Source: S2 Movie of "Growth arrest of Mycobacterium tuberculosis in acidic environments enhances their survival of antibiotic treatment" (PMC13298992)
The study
The authors use single-cell imaging to ask how individual Mycobacterium tuberculosis bacteria adjust their growth in neutral or acidic medium, and how this relates to antibiotic survival.

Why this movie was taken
It is the neutral (pH 7.0) half of a neutral/acidic pair. Wild-type strain CDC1551 was labelled for 24 h with HADA, a fluorescent D-amino acid built into the cell wall, then washed and loaded into a microfluidic device with flowing pH 7.0 7H9 medium at 37 °C. No drug is described. HADA (green) marks wall present at loading; wall made afterwards is unlabelled. One panel, HADA merged with brightfield (apparently the blue background). Viewing chambers are 60 µm across and 0.8-0.9 µm high; the large round outline is probably one. The methods give one image per hour for 120 h, but the file has 140 frames, so exact timing is unsure. No clock or scale bar is seen in the first and last frames.

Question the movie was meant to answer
How does each labelled bacterium, and its descendants if any, behave over several days in neutral medium?

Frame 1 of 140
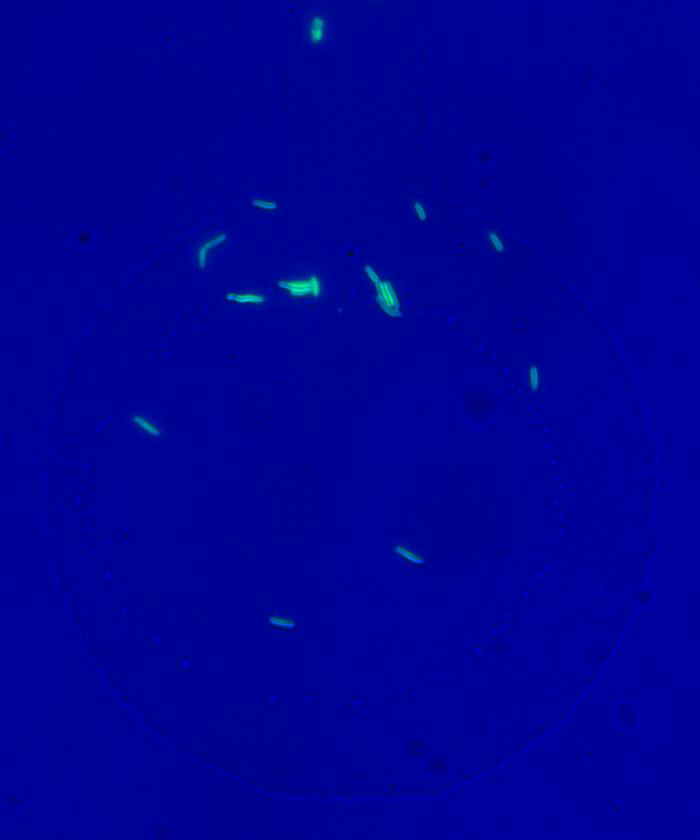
Each rod is a single *Mycobacterium tuberculosis* cell, enclosed by a peptidoglycan mesh bound to arabinogalactan and waxy mycolic acids. From other work, mycobacteria elongate by inserting new wall near their poles rather than along the sides, often unequally between old and new pole, then divide at a septum, doubling in roughly a day in rich neutral medium. HADA enters peptidoglycan mainly through transpeptidases that swap D-amino acids into its stem peptides. With the label washed away, inherited wall should stay marked while new wall is dark, so growth at one or both poles, division, or arrest can be read cell by cell, provided the dye does not fade or the wall turn over much.

The bacteria are now at the start of this chase. HADA runs along essentially the whole length of the isolated rods, about 2.5-3 µm judged against the 60 µm chamber, and no long unlabelled tips are evident, as expected after a 24 h pulse. Most cells are alone, but some lie side by side in small bundles, probably held by their waxy surfaces; their stronger signal partly reflects overlapping walls. One V-shaped pair may be sisters still joined after division. Labelling shows earlier wall synthesis or remodelling; it cannot yet show which cells will grow.

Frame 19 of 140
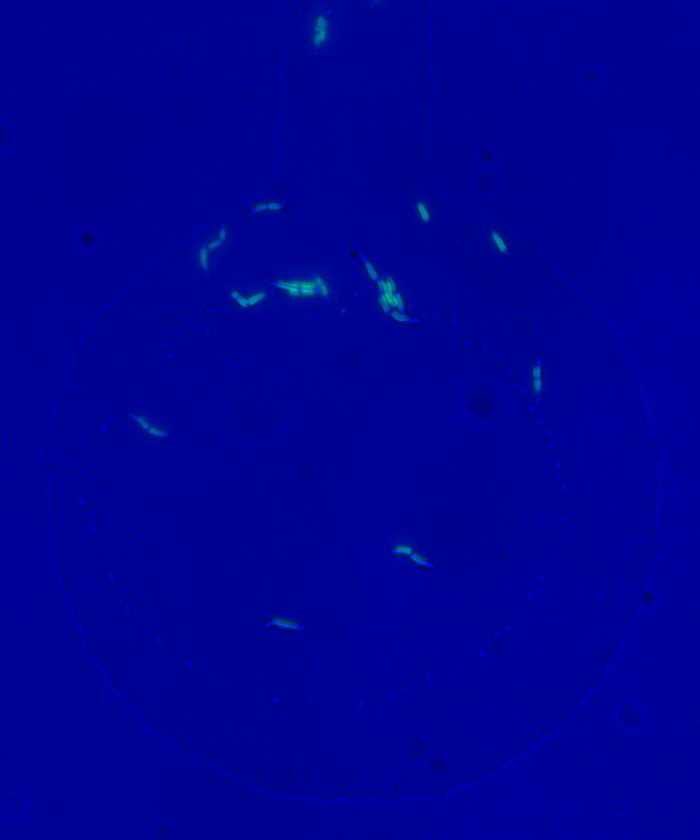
Most of the bacteria are growing and beginning to divide in neutral medium, so they resumed the cell cycle soon after loading. Unlabelled tips now extend beyond the HADA-marked wall, often at both ends and sometimes unequally, while the old wall stays as a labelled core. This is direct evidence here for polar insertion. One isolated rod near the chamber floor lengthened from about 2.7 to 4 µm without a clear midcell gap.

Several others first developed a narrow unlabelled gap near midcell, probably new septal wall that will form the daughters' new poles. In the central rod the gap came first and a bend followed. In other work, such bending accompanies rupture of the outer wall at the septum, leaving sisters hinged. One arm of the original V has now split too, supporting the idea that its arms were separate cells.

Two rods near the inlet show little elongation and no gap. They may be lagging, arrested or dead; labelling alone cannot distinguish these.

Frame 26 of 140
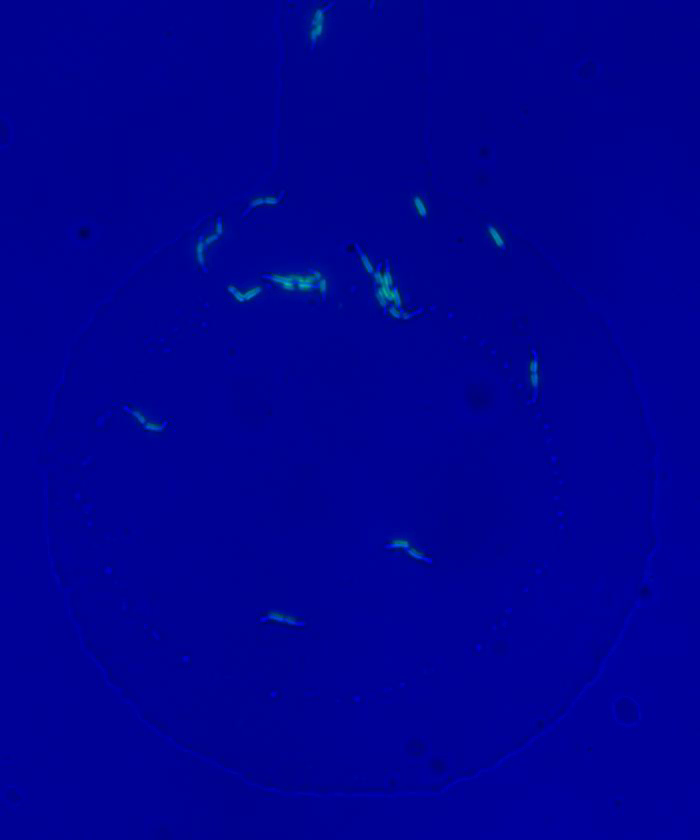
The dividing bacteria keep growing mainly from their outer ends, which are the poles inherited from the mother cell. The rod beside the row of small posts shows this best. Its two HADA-marked halves keep about the same length and the gap between them stays narrow, while the unlabelled tips lengthen at both ends, taking the whole cell or sister pair from about 4.4 to 5.3 µm. The central hinged pair and the bent pair at the left edge also have longer outer tips with little new wall at the hinge. Poles formed at the septum therefore seem to lag, as in other work on mycobacteria, where a new pole grows slowly before it speeds up (PMC6978421).

The floor rod, unbroken at frame 19, now has a faint break in its HADA-marked core, so it has probably begun its septum later than its neighbours. The labelled pair in the inlet channel is growing too, with unlabelled tips of its own.

In the two bundles, labelled segments spread apart and unlabelled tips project outward, probably because growing neighbours push one another while still adhering.

The two rods near the inlet still show no measurable growth or septal gap, making a brief lag less likely, though arrest and death remain indistinguishable.

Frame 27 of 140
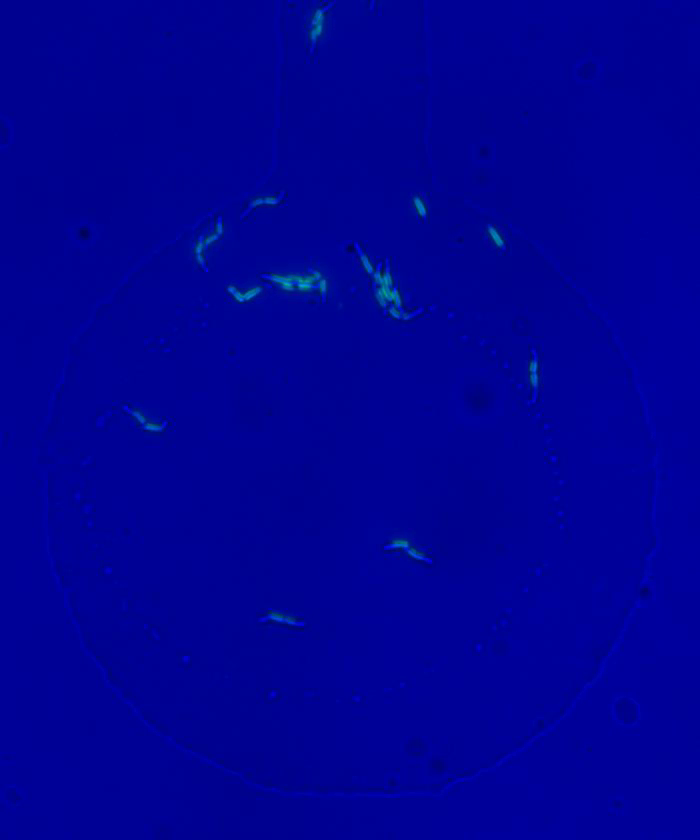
The bacteria do not visibly change over this single frame, which fits the slow pace of mycobacterial wall synthesis. The rod beside the posts had gained about 0.13 µm per frame over the preceding interval, divided between two tips, so one more frame of polar insertion would be close to or below the smallest change resolvable here. Its HADA-marked halves, the narrow gap between them and its unlabelled tips all look the same. Some tips stand out slightly better, including one on the pair in the inlet channel, but the chamber edge is also sharper, so a small focus shift could explain this rather than a burst of growth.

No new septal gap or bend appears, and the hinged pairs keep their angles, so no further division step can be claimed. The two short rods near the inlet remain labelled along nearly their whole length; one frame adds little to the question of arrest versus death.

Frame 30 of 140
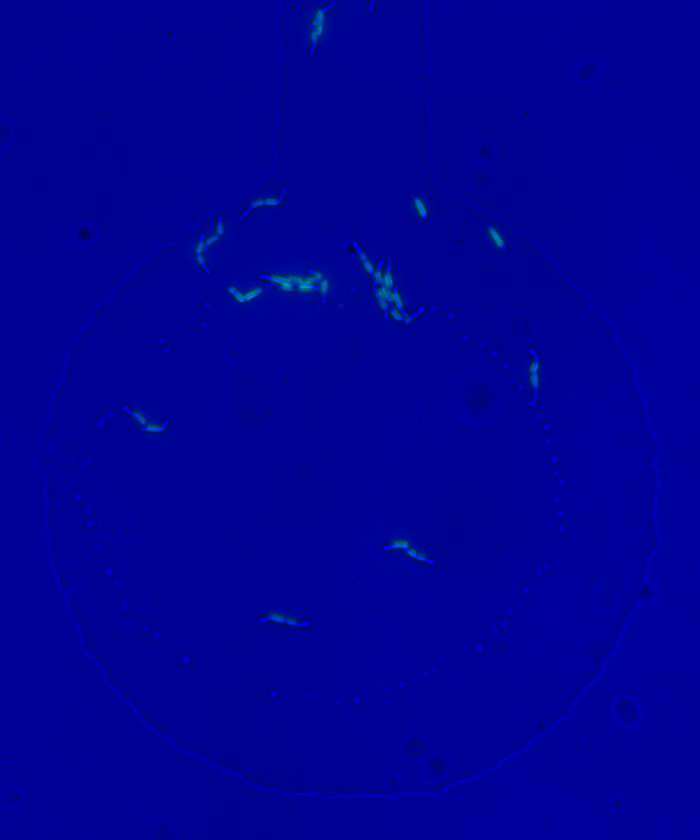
The growing bacteria are still adding wall at their outer poles, and over three frames the gain is just measurable. The isolated rod near the chamber floor and the central hinged pair are each about 0.3-0.5 µm longer, nearly all of it in unlabelled tips, while their HADA-marked segments keep their length. The rod beside the posts gains little, but its upper tip now curves, probably because it is growing against an obstacle or is held by adhesion farther back.

The central pair may be starting a second division: a faint break now shows inside the HADA-marked wall of its lower sister, well away from the hinge.

The clearest change is in the bundle next to the posts. Its lowermost cell kept a smooth curve through frame 28, had a sharper V by frame 29, and then held that angle. The bend lies near the junction between labelled and new wall. Its unlabelled arm ends close to a post, so crowding or contact could have buckled it; a hidden septum giving way would also fit the quick onset, but no gap proves division.

The two inlet rods show no measurable growth.

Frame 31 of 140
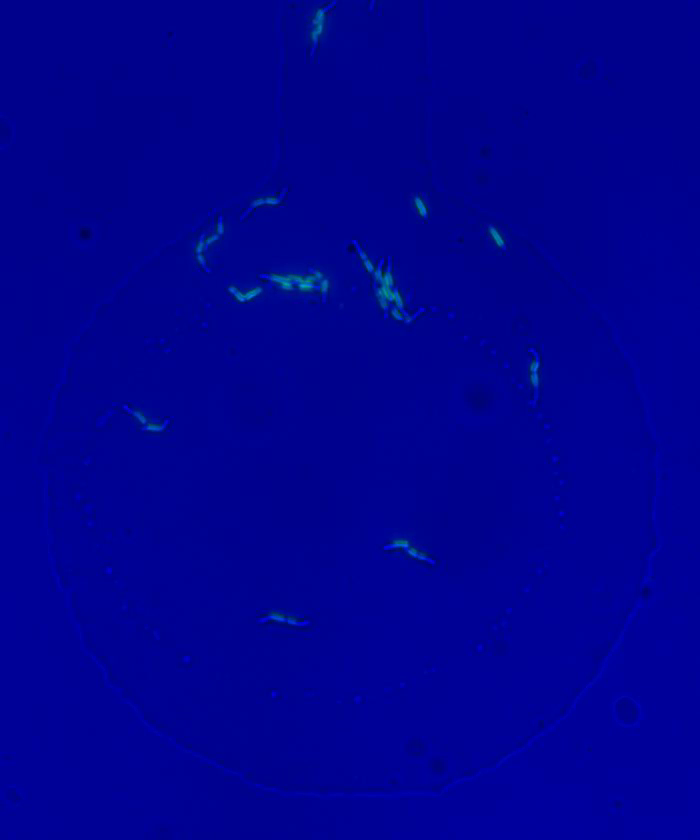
The bacteria show no clear advance in length over this single frame, as expected when polar wall synthesis adds only a fraction of a micrometre per frame. The isolated rod near the chamber floor stays at about 5 µm, with unlabelled tips at both ends. The hinged pairs keep their angles, and the sharply bent cell beside the posts holds its V, so that bend was a brief mechanical step rather than continuing movement.

Two septal breaks become more convincing. The one in the floor rod's HADA-marked core persists, so this cell is dividing later than its neighbours. The faint break inside the central pair's lower sister is also still there and now separates two labelled pieces, so one sister has probably begun another septum. The cells are therefore not dividing in step. Both breaks lie between pieces that are almost in line, so there is no sign yet of the bending that would suggest separation.

The two inlet rods remain labelled along their length, without new tips or gaps.

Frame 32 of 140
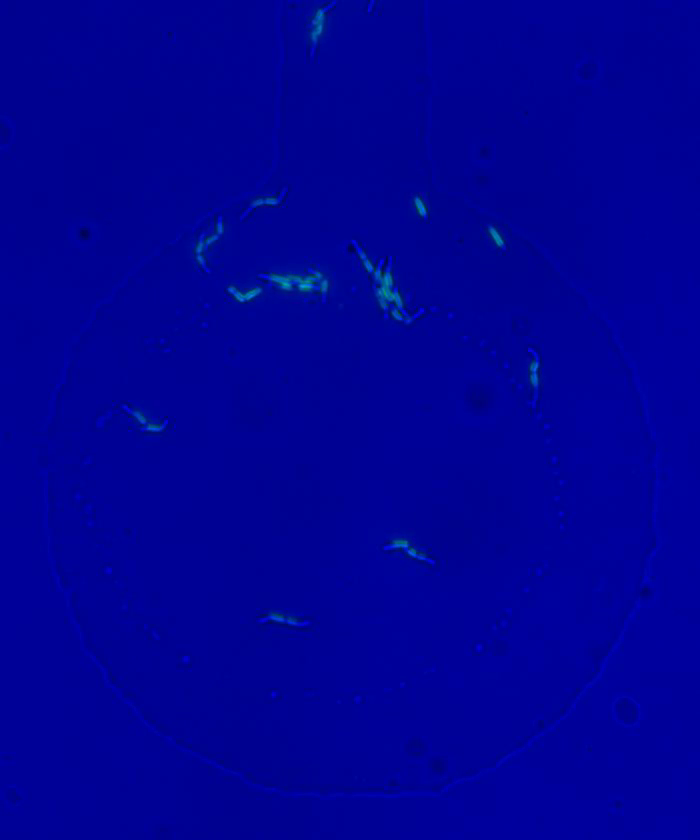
The bacteria make no visible progress over this single frame, which is consistent with polar wall synthesis too slow to resolve at this interval. The isolated rod near the chamber floor stays at about 5 µm, and any gain at its unlabelled tips is within measurement error. The hinged pairs and the sharply bent cell beside the posts keep their angles, and no new gap appears in any other cell.

The narrow break in the floor rod's HADA-marked core persists at the same place, which makes a real band of new septal wall more likely than a flicker in focus. It has not widened measurably and the two halves remain nearly in line, so the cell is probably still building its septum, or its daughters are still held together by the outer wall layers; the label cannot show whether their cytoplasms have separated.

The two inlet rods remain unchanged.

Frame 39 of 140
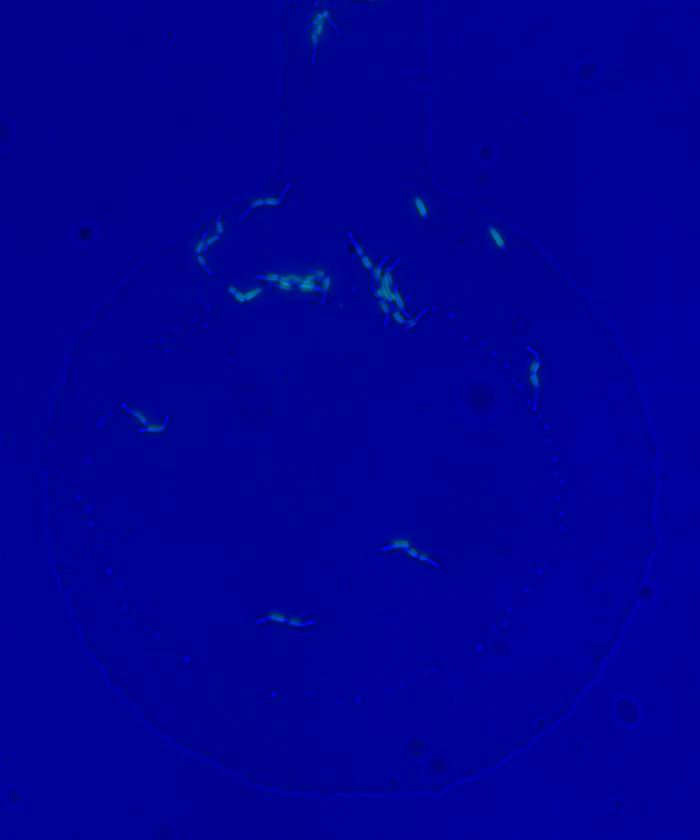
The growing bacteria lengthened steadily at their outer poles, and seven frames is long enough to measure it. The floor rod, the central hinged pair and the rod beside the posts each gained roughly 0.7-0.9 µm, mostly in unlabelled tips, while their HADA-marked segments stayed the same length. The cell by the inlet wall also extended at both ends. That inherited wall keeps its length points to continued polar insertion, with little insertion along the sides.

A smaller share of new wall now goes in at septa. The floor rod's labelled halves moved about 0.3 µm apart, and the break inside the central pair's lower sister became darker and slightly wider, which supports a second septum there.

The bent pair at the left edge shows the likely next step: a short unlabelled stub projects past the hinge from its lower daughter. If real, a septum-derived pole is starting to elongate after its lag and slipping past its sister.

In the bundle by the posts, more unlabelled tips fan outward, as expected if adherent neighbours push apart.

Not all cells join in. The two inlet rods remain unchanged, and the short V beside the other bundle, labelled almost to its ends, barely grew, so growth differs between cells sharing the same medium.

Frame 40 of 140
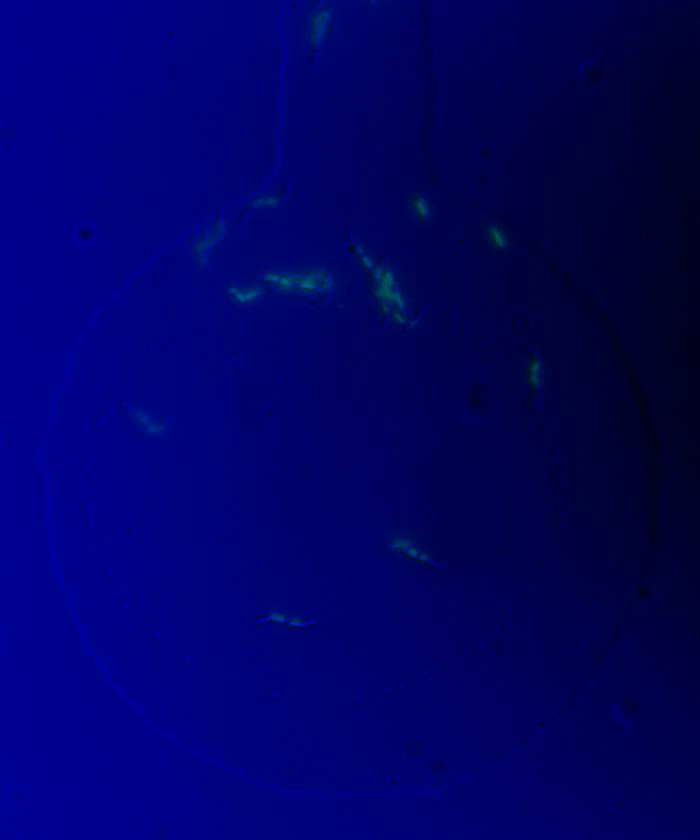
The bacteria show no change in growth or division that can be credited to this single frame. Uneven brightfield illumination and a focus shift hide many unlabelled tips and blur the HADA, so the apparent loss of new wall on the rod beside the posts and the bent pair at the left edge should not be read as shrinkage or lysis. Mycobacterial wall is a covalent mesh that would not retract at many separate poles at once, and the chamber edge and posts fade along with the tips.

The labelled segments stay where they were, so the cells remain held in place. The floor rod, still fairly sharp, keeps its two HADA-marked halves, the break between them and its unlabelled ends at about the same length.

The possible new-pole stub on the left-edge pair can be neither confirmed nor rejected here. The two inlet rods keep their label and position; their slightly shorter, dimmer look is probably blur, so it says nothing new about arrest or death.

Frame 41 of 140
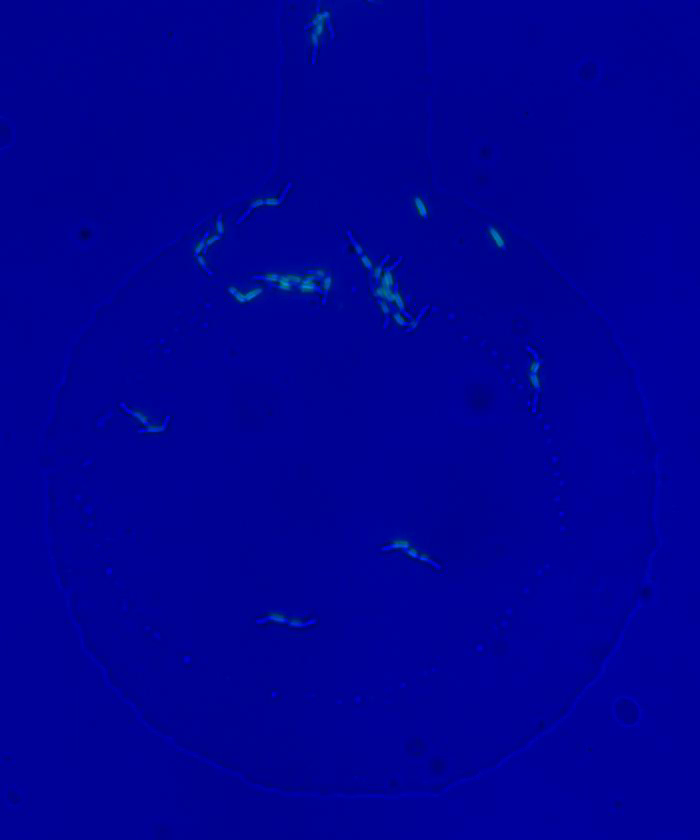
The growing bacteria kept their new wall throughout, so the apparent loss in the previous frame was optical. With focus and illumination restored, unlabelled tips reappear on both sides of the floor rod, the central pair, the rod beside the posts and the cell by the inlet wall. The first three span roughly 6-6.5 µm, and their HADA-marked segments are still separated by narrow gaps. No growth can be assigned to this one frame.

The sharper view strengthens one tentative point. On the left-edge pair, an unlabelled stub extends past the hinge from the lower daughter, alongside its sister. Its return at the same place makes a real septum-derived pole more likely, one that probably began elongating after a lag, though overlap of the sisters still blurs where it starts.

The two inlet rods are again crisp and labelled almost end to end, without clear tips or gaps. Blur therefore was not hiding growth, but arrest and death remain indistinguishable.

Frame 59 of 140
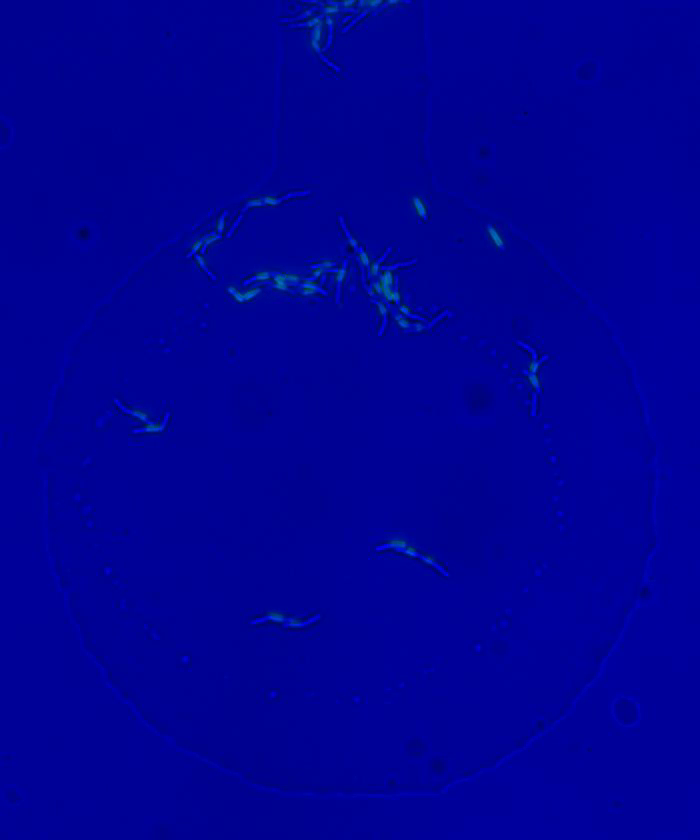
The bacteria are now elongating at poles made by division as well as at those inherited from the mother. The left-edge stub has lengthened by about 0.5-0.7 µm past the hinge, confirming a septum-derived pole. Short unlabelled tips also emerge beside the middle of the rod by the posts and at a hinge in the wall-side chain, and the floor rod's sisters begin to overlap at midcell. Daughters probably assembled elongation machinery there after a lag and are sliding past their sisters, giving a branched look without true branching. In the central pair's lower sister, the two labelled pieces moved about 1 µm apart with unlabelled wall between them, so wall is being added around its second septum too.

Growth rates diverge: the cell by the inlet wall gained about 3 µm, the central pair about 1.5 µm and the floor rod only 1 µm in outer span, though its overlap hides some gain. The inlet-wall cell's outer arm turned gradually until it lay nearly in line with the cell.

The cluster in the inlet channel is growing where it was. It began as the labelled pair seen from the start, put out unlabelled tips, and is now joined by cells advancing gradually into view from farther up the channel, some carrying HADA. They too are probably growing and being pushed along, though flow could help.

The two inlet rods and the short V barely changed, making a brief lag in the rods still less likely.

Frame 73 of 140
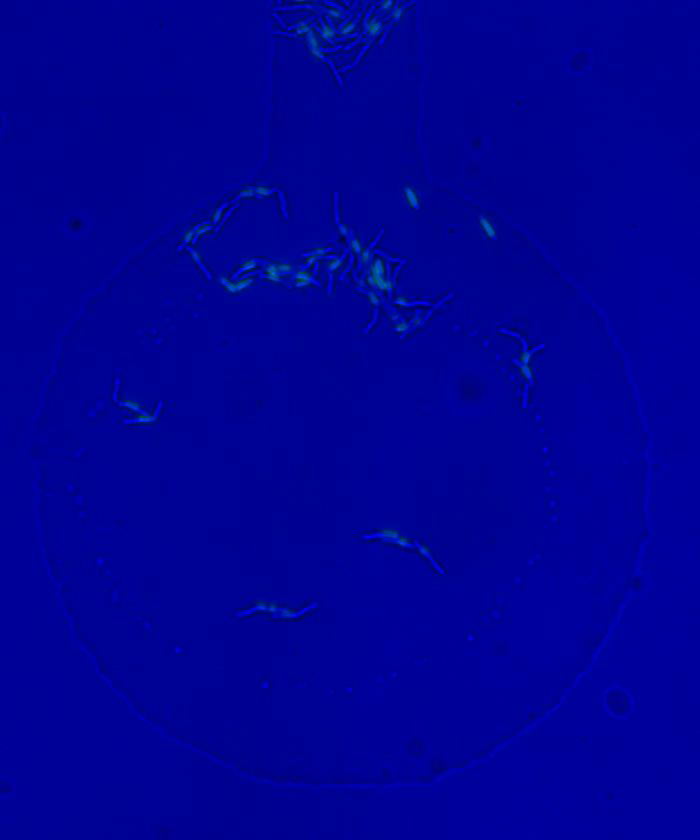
The growing bacteria are entering another division round. In the floor rod, one HADA-marked half split into two at about frame 65, leaving three labelled segments in a row, so this daughter is building a septum through inherited wall. The central pair's lower sister, whose second break opened earlier, bent at that place at about frames 68-70, and a short stub now emerges there, probably a septum-derived pole.

Other divisions may lie within wall made after loading. On the left-edge pair, the upper unlabelled arm stayed straight, then snapped into a sharp bend within one frame and held it. The swung segment is about 2-2.5 µm long and almost unlabelled, so a hidden septum could have given way. The inlet-wall cell's arm behaved differently, swinging steadily inward over about ten frames. That slow turn fits a weak joint being pushed by growth or drag better than a sudden rupture alone.

Polar elongation continues: the central pair and floor rod each gained about 1 µm, the floor rod's sisters overlap more, and the side stub on the rod beside the posts lengthened.

The inlet-channel cluster advanced by about 2-2.5 µm, with many unlabelled segments between labelled ones, consistent with growth diluting HADA.

The two inlet rods remain unchanged while neighbours grow, favouring prolonged arrest or death over a short lag.

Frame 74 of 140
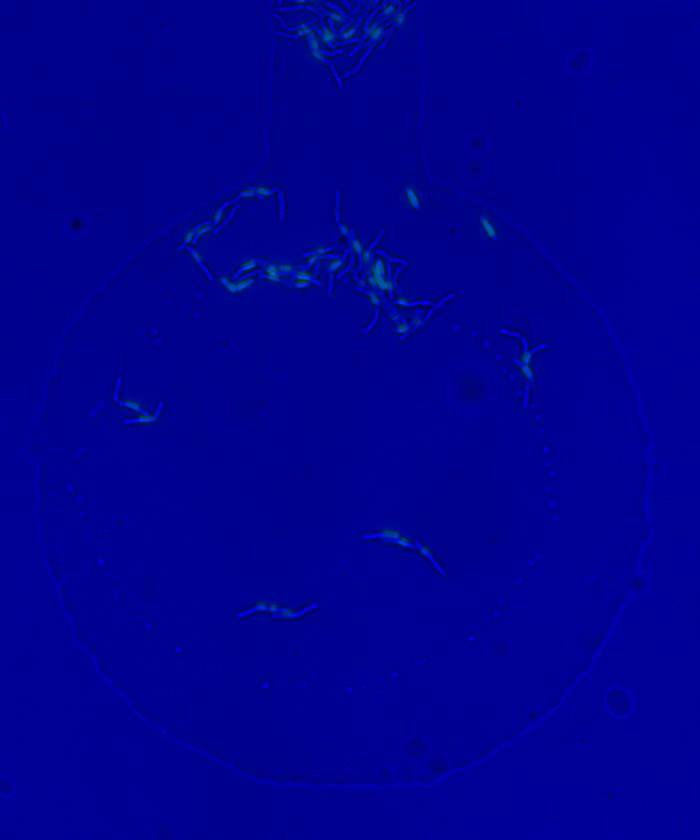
The bacteria show two small changes beyond measurement noise in this frame. The unlabelled arm at the end of the inlet-wall cell swung inward by roughly 10°, moving its tip about 0.3-0.4 µm, so its bend is now nearly a right angle. The arm pivots at the same hinge and stays straight, without clear lengthening, which suits a stiff rod rotating about a weak joint better than growth along a curve. The step matches the pace of the preceding frames, so it continues a slow swing. A septum that has partly given way could leave such a joint, with growth of the adjoining cell, flow or loosening adhesion moving the arm.

The inlet-channel cluster also moved about 0.35 µm toward the chamber as a body, while the resident bundles stayed still. That is more than one pole would add in a frame, so the combined elongation of crowded cells behind probably pushed it, though flow could help.

The left-edge pair keeps its sharp bend. The floor rod, central pair and side stubs show no resolvable growth, as expected from slow polar insertion. The two inlet rods keep their label and shape.

